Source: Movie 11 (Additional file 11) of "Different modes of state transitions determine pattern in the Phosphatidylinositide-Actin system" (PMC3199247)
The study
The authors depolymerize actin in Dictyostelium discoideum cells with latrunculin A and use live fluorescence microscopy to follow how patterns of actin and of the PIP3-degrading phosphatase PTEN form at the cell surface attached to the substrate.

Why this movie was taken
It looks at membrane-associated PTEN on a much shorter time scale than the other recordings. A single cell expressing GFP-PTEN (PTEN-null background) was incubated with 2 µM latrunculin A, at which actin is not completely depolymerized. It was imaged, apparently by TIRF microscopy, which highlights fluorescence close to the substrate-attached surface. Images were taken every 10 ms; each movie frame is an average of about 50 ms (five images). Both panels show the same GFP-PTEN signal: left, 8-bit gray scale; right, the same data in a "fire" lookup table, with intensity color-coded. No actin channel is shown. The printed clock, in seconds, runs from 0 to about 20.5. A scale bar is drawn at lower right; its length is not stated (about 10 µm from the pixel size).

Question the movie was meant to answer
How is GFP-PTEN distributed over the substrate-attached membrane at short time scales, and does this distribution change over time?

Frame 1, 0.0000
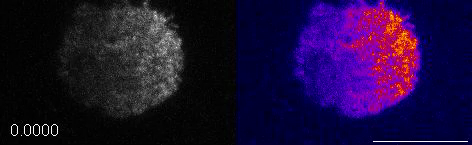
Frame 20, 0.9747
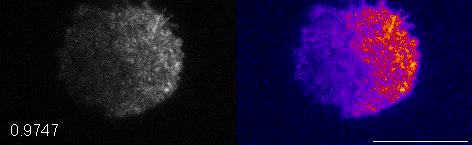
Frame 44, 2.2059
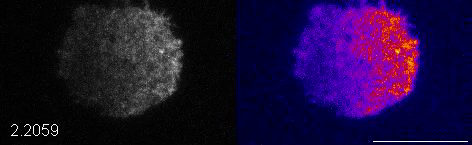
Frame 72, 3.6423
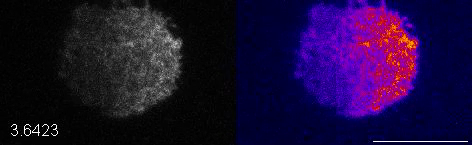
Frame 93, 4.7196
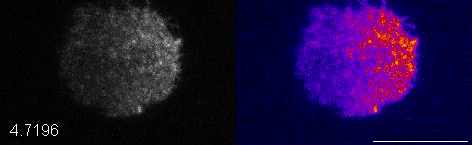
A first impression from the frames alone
The PTEN gradient flattens within 20 s by opposite changes on the two sides, with no travelling front. Seen: the poor half brightens gradually (about 75% at its centre by the earlier estimate) while the rich flank dims, and no sharp boundary crosses the cell. The rich-to-poor ratio falls from about 3 to about 2. Known: in Dictyostelium, PTEN exchanges between membrane and cytosol within seconds. Inference: the cell may be redistributing PTEN through the cytosol as its PIP2/PIP3 asymmetry weakens, so polarity can relax in place rather than only by moving a wave boundary. Alternatives are closer adhesion on one side with lifting on the other, or a slow drift of the TIRF illumination. The cell's top touches the edge of the field, so total signal is not fully captured.

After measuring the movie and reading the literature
PTEN gradient flattens within 20 seconds in one cell
In one drug-treated amoeba, a one-sided membrane layer of the enzyme PTEN dims on its rich side and brightens on much of its poor side within 20 seconds; the change is clear but seen once, and its cause is untested.

What cannot be tested comes first. Whether PTEN itself moved needs a membrane dye and a uniform slide; exchange needs bleaching; weakening lipid asymmetry needs PIP3 and PIP2 sensors. None exists for this cell. The pattern is counted in one cell.

What is seen is clear. Over 20 s the poor centre brightens 1.78-fold, the rich flank falls to 0.85, and their ratio drops from 4.65 to 2.23. The eroded-core mean falls only 5%, so bleaching is not the cause. The contact area shrinks by about 14%. The first reader missed that the poor half fills unevenly: lower-left strongly, upper-left barely.

No rigid front crosses the cell. Relaxation to a constant fits far better than translation along a strip (10.6% against 52% residual) and in two dimensions (0.31 against 0.61). Low contours do drift left, which in-place filling can also produce.

I first read the whole-core turn of about 18-20 degrees as the published PTEN circulation. A later test weakens this. The turn is smaller in inner disks and reverses in the lower half of the core; the gradient components follow a straight line, as a decaying gradient over a fixed offset would. Rotation with decay alone leaves 62% of the change.

Movie 10 gives mixed support. During its circulation phase, 31 of 59 windows with a falling rich side also have a rising poor side, mostly while the pattern turns. But none of 379 windows matches Movie 11's flattening at constant mean, and the paper's Fig 8B has a flat poor half. Movie 4 was not a reliable test.

Gap and illumination changes remain open. A planar illumination change fits as well as relaxation, although its size is implausible. The poor region's 50 ms cluster signal grows about twofold more than simple scaling predicts, which argues for added clustered PTEN, but compression and a closer membrane could mimic it.

My leading reading, near even odds, is a short slice of the known PTEN cycle, with circulation and 60-73 s transitions already reported. In-place relaxation is the main rival and the most novel case. Exchange through the cytosol is plausible from published lifetimes of 1.7-4.6 s and slow diffusion, but is inferred. Fig 9B already plots this recording without comment on the flattening. The nearest opened papers are the source and PMC6203803; what is left is one unremarked case.

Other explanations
1) In-place relaxation of polarity (about 27%). For: best two-parameter fit, near-constant core mean, straight gx-gy path. Against: upper-left hardly fills; adding rotation improves the fit from 0.31 to 0.24; no lipid sensor.
2) Membrane-substrate gap change, one side settling and the other lifting (about 18%). For: contact area -14%, right edge retracts, no membrane marker. Against: cluster covariance in the poor box rises 2.29 -> 13.76 as mean rises 18.7 -> 29.8, while late frames scaled down predict 4.7-5.0 at the early brightness, also after JPEG; but the codec is not JPEG and approach could favour clustered membrane over cytosolic haze. Not excluded.
3) Illumination drift (about 6%). For: planar multiplicative change fits as well as relaxation (0.309 versus 0.307). Against: needs roughly a 2.4-fold relative change across 10 um in 20 s (inference); same cluster excess. No uniform slide to test it.
4) Bleaching or display scaling (about 1%): cannot raise one region by 78%.
5) Lateral diffusion alone: published D too small; regression uninformative (R2 0.04).

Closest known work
Nearest: PMC3199247 (source; most of it opened): same treatment, circulation and rise/fall of PTEN. Left over here: poor-side filling with rich-side loss at near-constant core mean, unremarked and seen once.
PMC6203803 (opened, passages): latrunculin-treated Dictyostelium, PTEN/PIP3 travelling domains (95 +/- 38 s, with caffeine), PTEN lifetimes 4.6/1.7 s and slow diffusion; no ventral flattening at constant mean in the passages read.
PMC3542079 (opened, passages): asymmetry from local binding states plus cytosolic shuttling; simulated posterior/anterior ratio 2.5; same mechanism in principle.
PMC4161299 (opened, passages): PTEN hopping. PMC6432713 (opened, passages): Ras waves and PIP3 in latrunculin.
PMC8479871, PMC11079865: search openings only; PIP3 waves without actin. Arai et al. 2010, cited by the source, was not available to open.

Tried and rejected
Withdrawn: that a 20 degree turn at the published circulation rate identifies the cause; it is region dependent and reverses in the lower half. Saturation, repeated frames, camera floor drift: not found. Pure translation or rotation: poor fits here, while the same code picks rotation in Movie 10 at 144 s (0.256 versus 0.744 for relaxation), a positive control. Diffusion regression uninformative. SVD first mode only 43% of variance. Fixed-geometry poor/rich halves in Movie 10: correlation 0.04. Cluster statistics limited by compression.

